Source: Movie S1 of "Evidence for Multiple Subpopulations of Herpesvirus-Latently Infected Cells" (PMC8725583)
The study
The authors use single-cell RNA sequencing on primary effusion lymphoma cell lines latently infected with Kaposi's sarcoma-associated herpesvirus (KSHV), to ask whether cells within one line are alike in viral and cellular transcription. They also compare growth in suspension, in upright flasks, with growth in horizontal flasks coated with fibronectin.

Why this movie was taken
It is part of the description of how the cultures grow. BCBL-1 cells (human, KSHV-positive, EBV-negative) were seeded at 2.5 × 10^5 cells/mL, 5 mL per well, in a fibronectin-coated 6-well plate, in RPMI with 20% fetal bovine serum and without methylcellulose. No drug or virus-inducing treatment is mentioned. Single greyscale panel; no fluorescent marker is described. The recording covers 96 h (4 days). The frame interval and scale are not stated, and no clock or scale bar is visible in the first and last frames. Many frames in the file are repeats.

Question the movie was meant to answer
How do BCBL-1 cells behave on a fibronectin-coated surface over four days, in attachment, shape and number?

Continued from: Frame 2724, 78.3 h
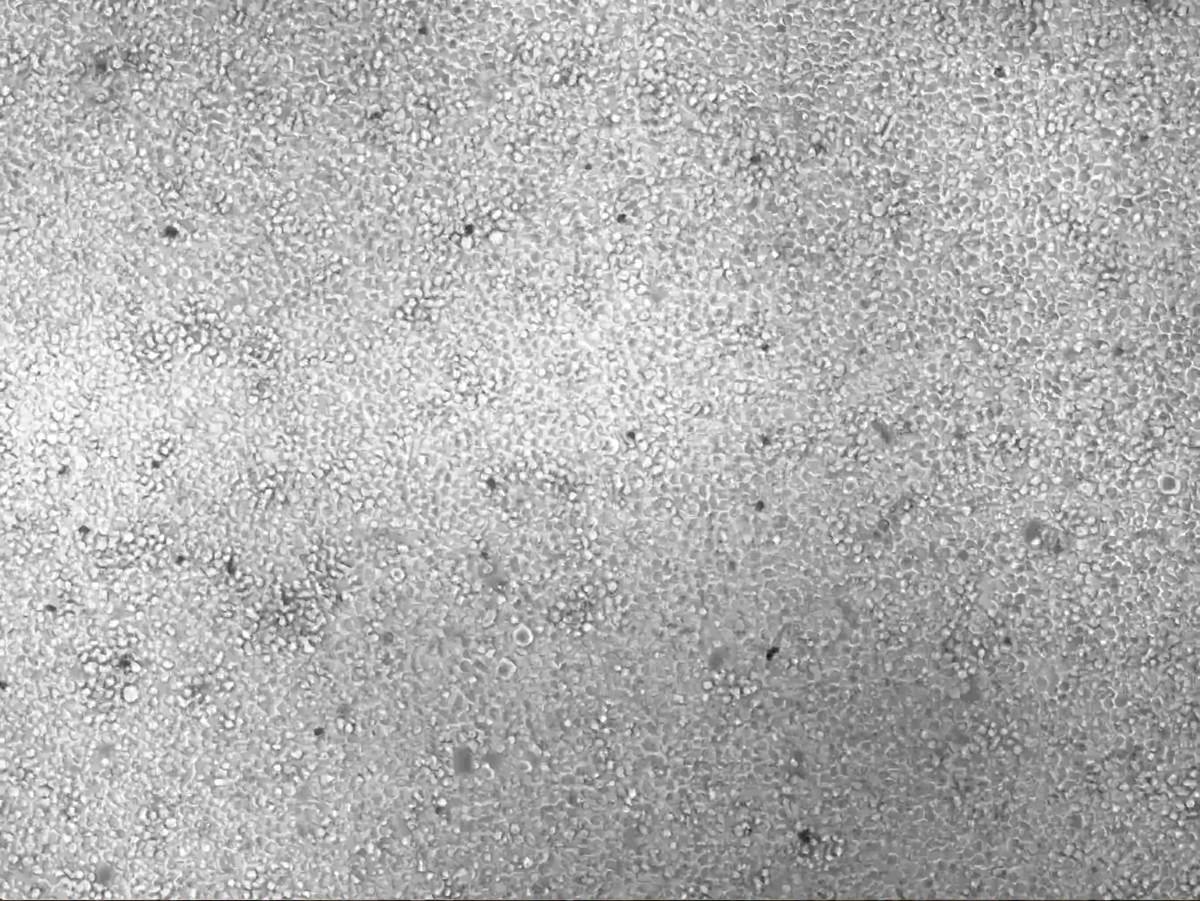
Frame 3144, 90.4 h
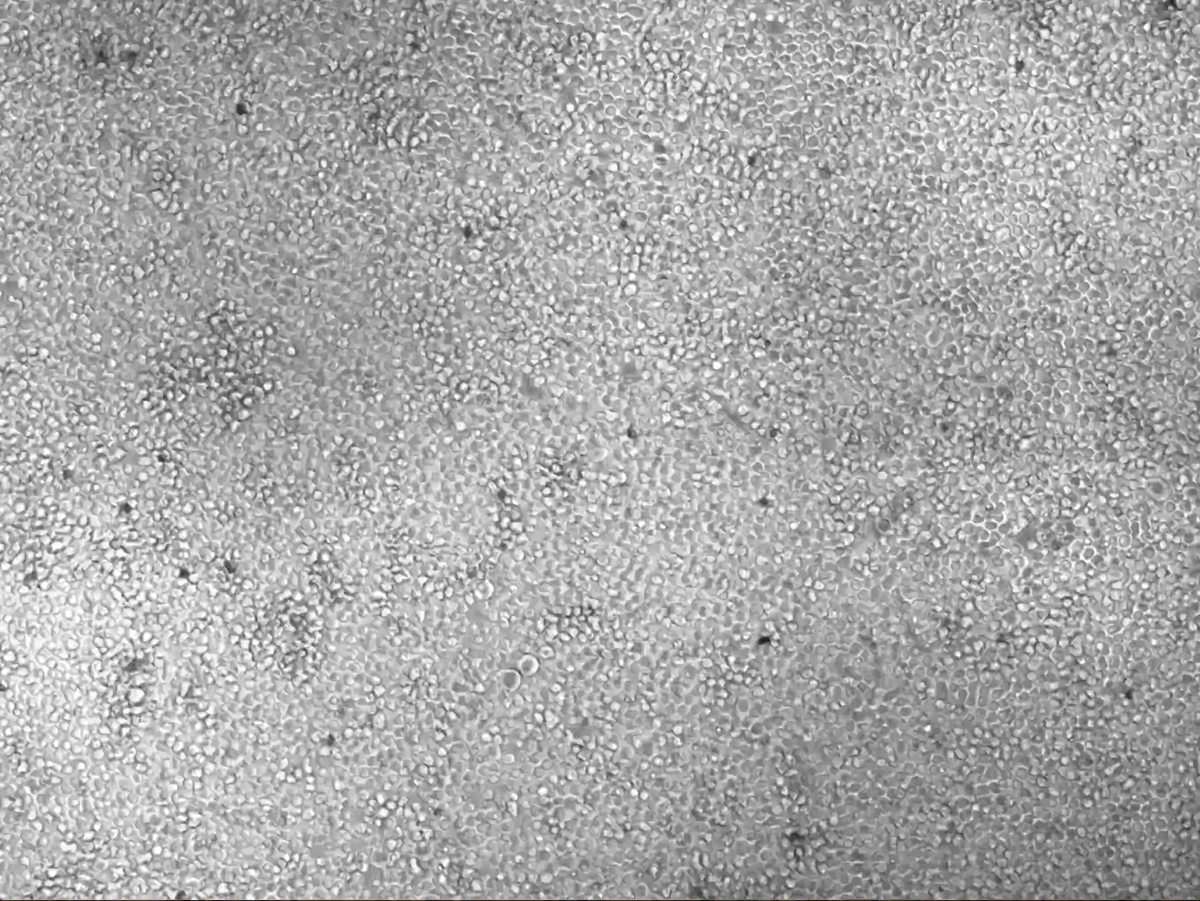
The BCBL-1 cells stay confluent while rounded cells above or within the sheet regroup into tighter piles. In the upper left-hand sheet, separate patches of rounded cells, still an open arc at 82 to 84 h, join by 86 h and gather into one compact mass by 88.4 h that persists at 90.4 h. The lower left cluster that had compacted earlier instead loosens and thins after about 82 h, without dispersing. Rounded cells can therefore gather in one place while loosening in another, as expected of reversible cell-cell adhesion and local movement. The upper mass may also have gained cells, but uneven illumination makes its footprint uncertain. The mosaic itself does not tighten further between 78 and 90 h, so division is not shown here. Another cluster becomes more distinct nearer the top, while the one below centre does not expand, so piling remains patchy.

The crowded layer can also move faster than I concluded: the dark speck above the upper mass travels roughly ten cell diameters, over half of that between 84.3 and 86.3 h. A second speck, fixed for the first 80 h, shifts about two cell diameters the same way over the same hours, while others barely move. This excludes stage drift and suggests patchy movement of the layer, although specks lying loose on top could slide without their cells.

The paired ring-like cells now lie side by side, still intact. Small dark patches continue to turn over, and no spreading cell loss is visible.

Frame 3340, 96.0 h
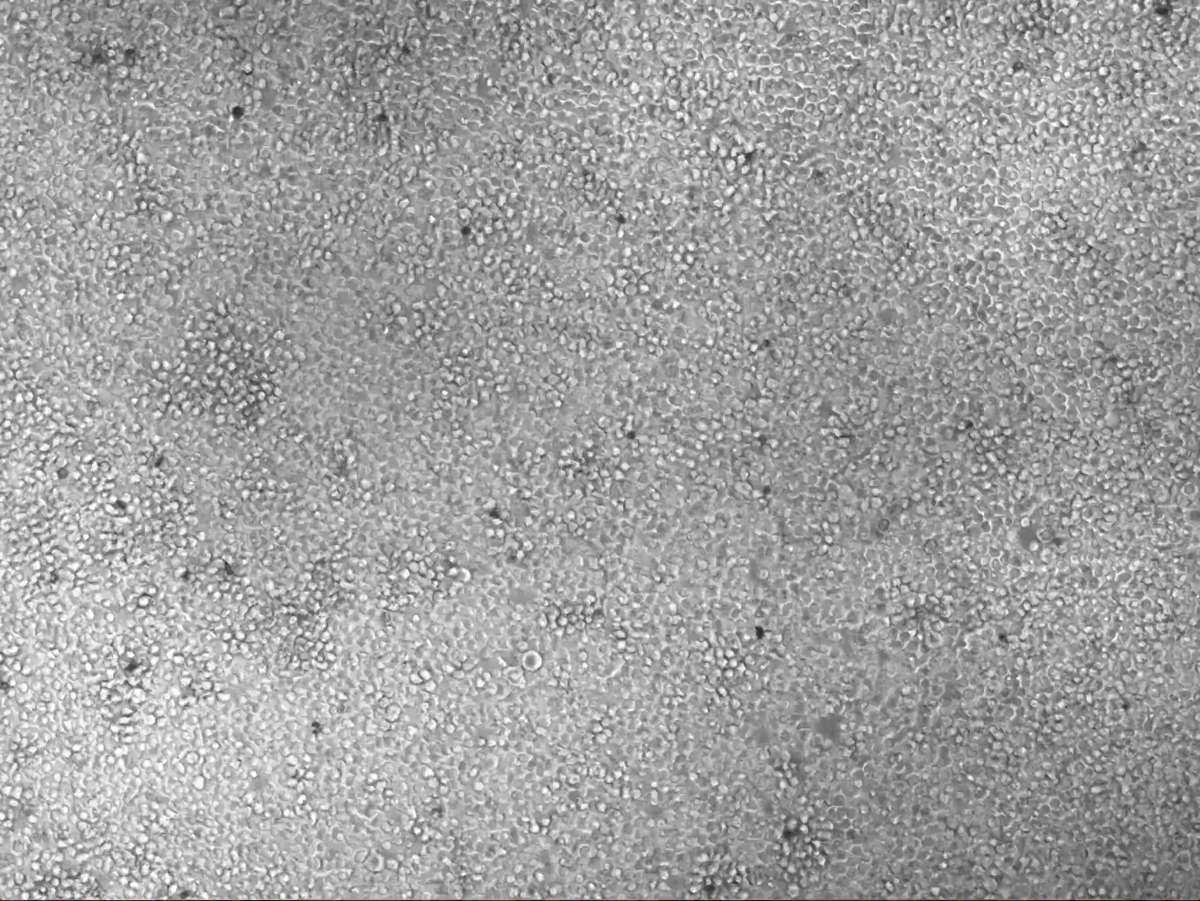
The BCBL-1 cells end the four days as a confluent, still mobile layer with local piles of rounded cells and no sign of widespread loss. The large upper left pile persists with little change in footprint, while looser rounded cells to the left of the ring-like pair draw into a compact band by about 94 h that remains at 96 h. Reversible adhesion and local movement can explain this. Neighbour spacing in the mosaic does not change between 90 and 96 h, so the layer's density appears to have levelled off; cells added to piles or floating above would not be counted.

The larger ring-like cell barely moves, whereas its smaller companion drops out at 91.3 h, returns, fades again and is not distinct at 96 h. Its repeated return favours vertical movement or being covered over lysis, though its final fate is open. Specks creep one or two cell diameters in different directions, and small dark patches still turn over, including a new one in the lower right-central sheet.

Over the movie, fibronectin supported a crowded sheet, probably through proliferation and loose attachment, without making these lymphoma cells fibroblast-like.

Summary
BCBL-1 cells are lymphoma cells that normally grow unanchored. On fibronectin they formed a crowded, mobile sheet, apparently through weak contacts with the matrix and each other and probably through proliferation. At 0 h, rounded singles, chains and clumps left about half the surface bare. By 12 to 24 h, patches had merged and crowded cells formed a polygonal mosaic, while isolated cells stayed round. From 24 to 50 h, cells and small groups detached, regrouped and entered gaps from several sides, leaving one branched gap at 49.9 h. It closed by about 60 h. Because cover roughly doubled without the mosaic loosening, division is the likeliest main source of cells, though no mitosis was resolved and immigration remains possible. The mosaic then tightened until about 78 h and levelled off. After confluence, cells kept shifting: small dark patches, probably holes, came and went. Rounded cells regrouped into local piles, most clearly from about 74 h. No widespread loss appeared by 96 h. Viral state was not visible.

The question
The movie answers this partly. Shape is clearest: cells stay round when isolated and become polygonal when packed, without elongated, fibroblast-like spreading (0, 37.0 and 49.9 h). Attachment is supported only indirectly. Patches persist and cells form a nearly single-layer sheet, yet cells change places between exposures 10 to 20 minutes apart, so their hold seems loose. Without washing, an uncoated well or integrin blockade, settling cannot be separated from fibronectin-specific adhesion. Number very probably rises: cover grows from about half at 0 h to about 55% at 12 h, 72% at 24 h, 88% at 37 h and almost complete by 62 h. Neighbour spacing in the mosaic then stands about 10% lower at 78 to 96 h than at 41 h, roughly a quarter more cells per area, though focus and rounding could account for part of this. No further tightening is seen after 78 h, but piled or floating cells are not counted, so growth may continue unseen. One uneven field may not represent the well.

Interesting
1. Confluent cells still rearrange: patches open and close between 62 and 66 h. Weak, reversible adhesion could keep the sheet fluid. I am moderately confident, since focus or material above the sheet may explain some patches. Tracking labelled nuclei with and without integrin or ICAM-1/LFA-1 blockade would test this.

2. Rounded clusters recur in similar regions, some around dark specks. One in the lower left compacts by 74 h and loosens after about 82 h, while another above it gathers into a compact pile by 88 h and remains at 96.0 h. They could be proliferative overflow, adhesive foci or dying cells. Local piling is likely; its cause is unknown. Confocal stacks with EdU, a viability dye and annexin V would separate these, and a lytic reporter would show any link to viral reactivation.

3. A few unusually large ring-like cells move and appear to stay intact for many hours, which argues against rapid lysis; several fade and return, which fits vertical movement or focus. They may be polyploid, swollen or vacuolated. I have low confidence in their identity, and even non-cellular bodies are possible. Membrane, DNA and viability dyes, with LANA and lytic-protein staining, would test this.

